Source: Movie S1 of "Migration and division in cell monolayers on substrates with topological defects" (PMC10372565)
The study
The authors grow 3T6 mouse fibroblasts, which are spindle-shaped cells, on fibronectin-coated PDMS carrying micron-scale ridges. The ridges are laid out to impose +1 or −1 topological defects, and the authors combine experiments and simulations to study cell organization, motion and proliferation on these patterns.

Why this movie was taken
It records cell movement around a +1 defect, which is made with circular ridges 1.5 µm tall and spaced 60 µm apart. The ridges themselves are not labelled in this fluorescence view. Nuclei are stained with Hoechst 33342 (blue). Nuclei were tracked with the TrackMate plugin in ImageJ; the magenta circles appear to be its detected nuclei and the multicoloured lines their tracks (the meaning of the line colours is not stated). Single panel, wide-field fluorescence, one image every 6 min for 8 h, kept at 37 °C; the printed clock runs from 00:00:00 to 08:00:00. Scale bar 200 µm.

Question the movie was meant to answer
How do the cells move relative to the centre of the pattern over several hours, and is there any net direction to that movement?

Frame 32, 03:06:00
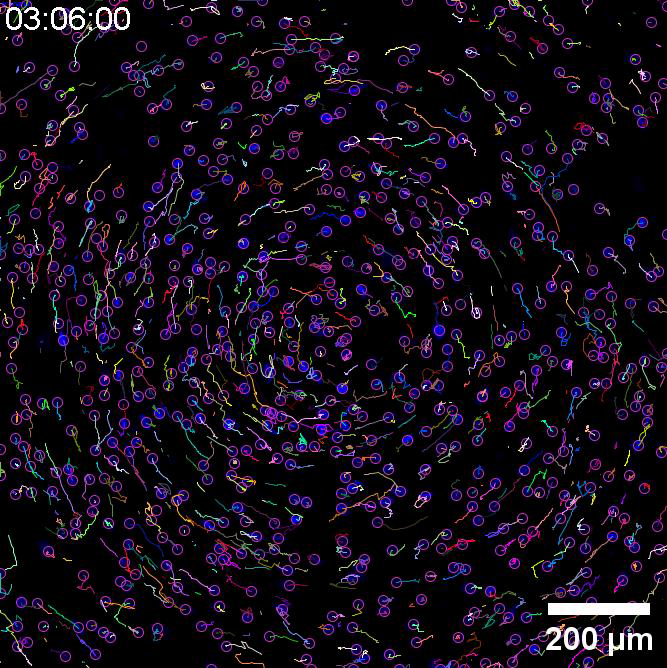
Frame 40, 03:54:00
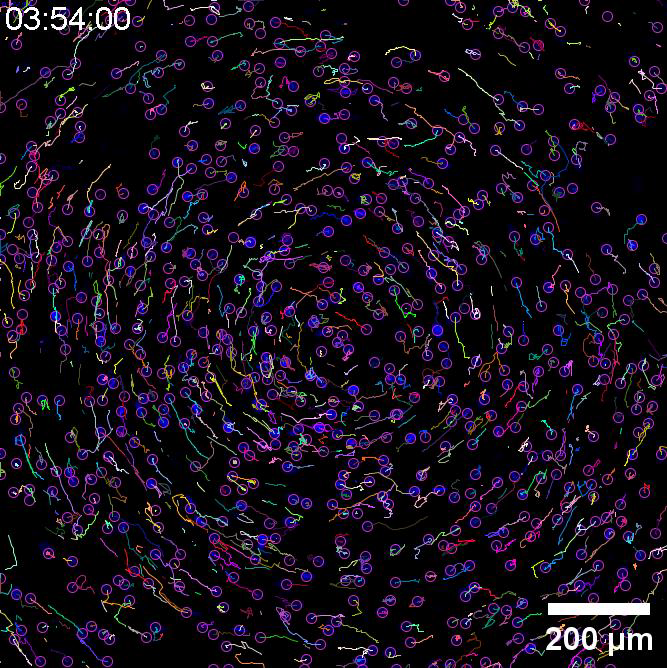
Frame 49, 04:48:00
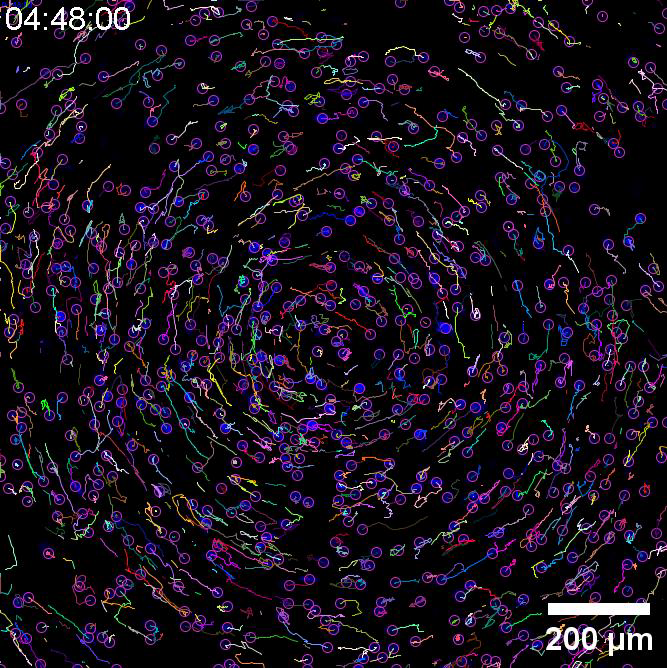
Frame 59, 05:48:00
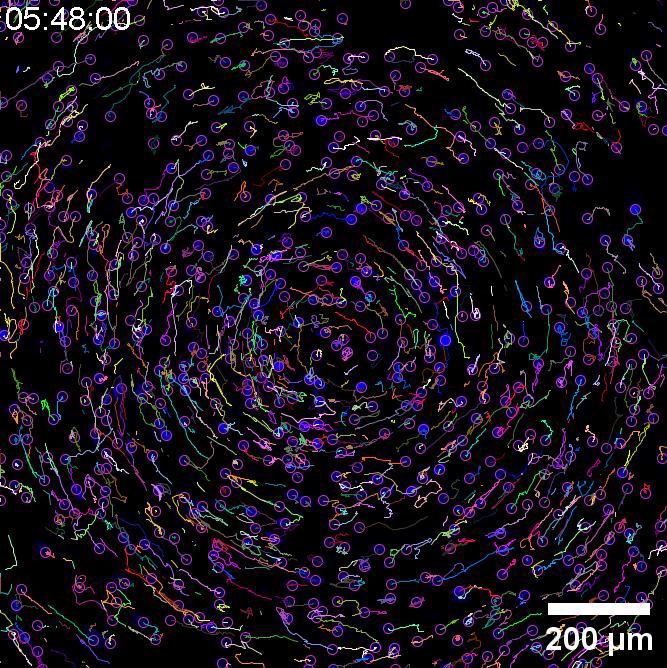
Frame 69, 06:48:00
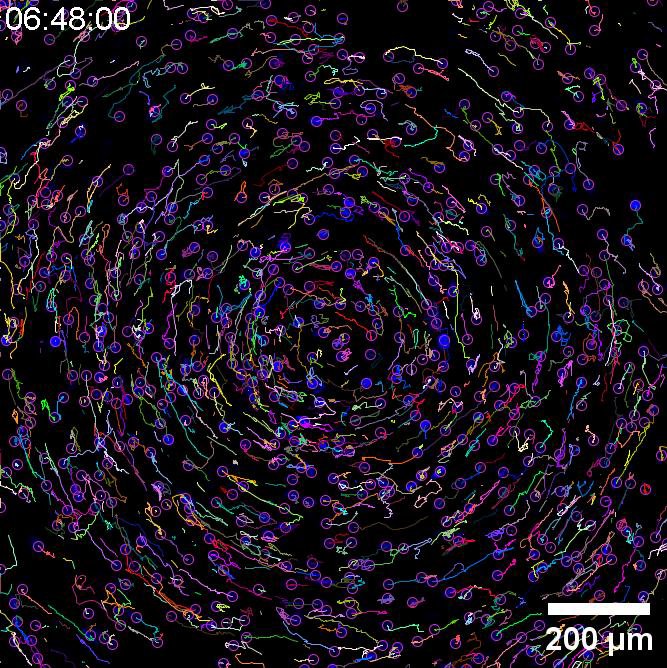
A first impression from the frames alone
Accumulated tracks may gather into concentric lanes, possibly set by the 60 µm ridge spacing. Frames: the late tracks form nearly closed arcs, and some arcs appear separated by thinner, track-poor bands, especially right of the core. The notes report six-hour displacement of about 60 µm along the rings but 22 µm across them, and only about 2% of well-followed cells changing radius by more than one ridge spacing. Inference: besides orienting cells, the 1.5 µm ridges may act as soft lane boundaries that nuclei avoid or follow. Steric alignment alone would make motion anisotropic without preferred radii. The banding is judged by eye and could be chance.

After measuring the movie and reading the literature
Low circular ridges act as leaky lane dividers
On one bull's-eye of ridges only 1.5 µm tall, fibroblast nuclei sat on the ridges at least a quarter less often than between them, and moved across a ridge about half as often as across the middle of a groove.

What cannot be tested comes first: there is one experimental movie, one pattern, and no ridge-free control, so the claim covers this pattern only.

The first reader saw tracks run in concentric lanes and feared a trick of the eye. The lanes are real. The ridges are unlabelled in the movie, but Fig. 1G shows the same field with ridges drawn; 41 of 43 nuclei match frame 11 to about a pixel. Folded on that ridge spacing, nuclei are rarer on ridges: 68 of 524 in the first frame, where 105 are expected. No random shift of the tracks (0 of 500) and no displaced centre (0 of 300) did as well. Nine of ten ridges dip.

Some results cut against a neat picture. With the figure's centre, 5 of 16 sectors, all at the top, show no dip. A centre computed only from the direction of motion lies about 10 µm lower, and there all 16 sectors dip. The lanes are therefore secure but their depth is not: density on ridges is somewhere between 0.43 and 0.74 of that off ridges. Nor do the nuclei gather during the movie: lanes are as strong in the first hour as later. Only the drawn tracks accumulate, and the origin of the lanes is not seen.

Motion respects the lanes. Over six hours 51 of 256 tracks changed lane across a ridge, against 86 of 256 across a boundary placed mid-groove; over all three-hour windows the ratio is 0.52 (CI 0.40-0.64). Alignment alone would give equal numbers. But the ridge leaks: per nucleus present, crossing is 0.91 of the mid-groove rate (CI 0.80-1.04), so no slowing on the ridge is shown. Nuclei drift weakly away from ridges. Missed detections are unlikely, since raw stain and uncircled stain are also lowest at ridges. Why nuclei avoid ridges was not tested.

The source paper holds the main idea: nuclear area on 1.5 µm ridges is about 0.85 of that off them in fixed samples, and its model penalises ridge overlap. It gives no live crossing rate, and its density plots use 60 µm rings, which hide lanes. Osteoblasts are likewise hindered, not stopped, by 1 µm steps.

The observation is confirmed and the soft-boundary reading supported for this pattern. What is new is modest: a live crossing rate, and the sign that it mostly follows occupancy. Folding the authors' ten tracked patterns on measured ridge positions would settle it.

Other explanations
1. Chance banding (<2%): 0 of 500 track shifts, 0 of 300 displaced centres, and a search on 60 displaced centres never below 0.73.
2. Alignment alone, no preferred radii (<5%): predicts equal crossing at any radius; found ratio about 0.5.
3. Nuclei missed on ridges by optics or tracking (about 4%): track-end rate is not raised at ridges. Raw blue signal, independent of the circles, dips at ridges (0.75-0.82 vs 1.1-1.2), and stained pixels outside any circle are also fewest there (0.016-0.018 vs 0.025-0.029), so missed nuclei do not pile up on ridges. A ridge that dims all fluorescence is not fully excluded; median brightness of detected nuclei varies 79-100 with one low bin (79) just outside the ridge.
4. Groove settling at seeding as sole cause (about 10%): lanes exist at frame 1, so their origin is not seen. Against it: they persist while 51 of 256 tracks change lane in 6 h, and drift is away from ridges.

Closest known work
Nearest: PMC10372565 (source, opened): same cells and ridges; static occupancy at four heights and simulated crossing. Left as new: a live crossing rate at 1.5 µm and its relation to occupancy.
PMC8924172 (opened, passages): MC3T3 osteoblasts climbing 1-25 µm barriers; from flat surface 39.3% climb 1 µm, 2.7% climb 25 µm. Same: low steps hinder without stopping. Differs: other cell, plateaus.
PMC3176770 (opened, passages): Schwann cells move parallel to edges of 30/60 µm PDMS microgrooves, even without continuous contact. Differs: deep grooves, no monolayer.
PMC9120158 (opened, passages): endothelial monolayers on 5 µm grooves form antiparallel streams, less defined at 1 µm depth. Differs: collective streams.
PMC10709656 (not opened, abstract only): fibroblast response to ridge and groove dimensions.

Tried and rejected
First ring detector lost late nuclei (653 to 399); replaced. The drawn ridge centre and the motion centre differ by about 5 px (10 µm) in y, 2 SD; both are reported. Synthetic thinning returned about 0 for no depletion, -0.145 for 30% and -0.245 for 50%. Simulation cell detection failed. SI Fig. S1d could not be measured reliably by eye. The ridge-strength comparison was dropped after a check.

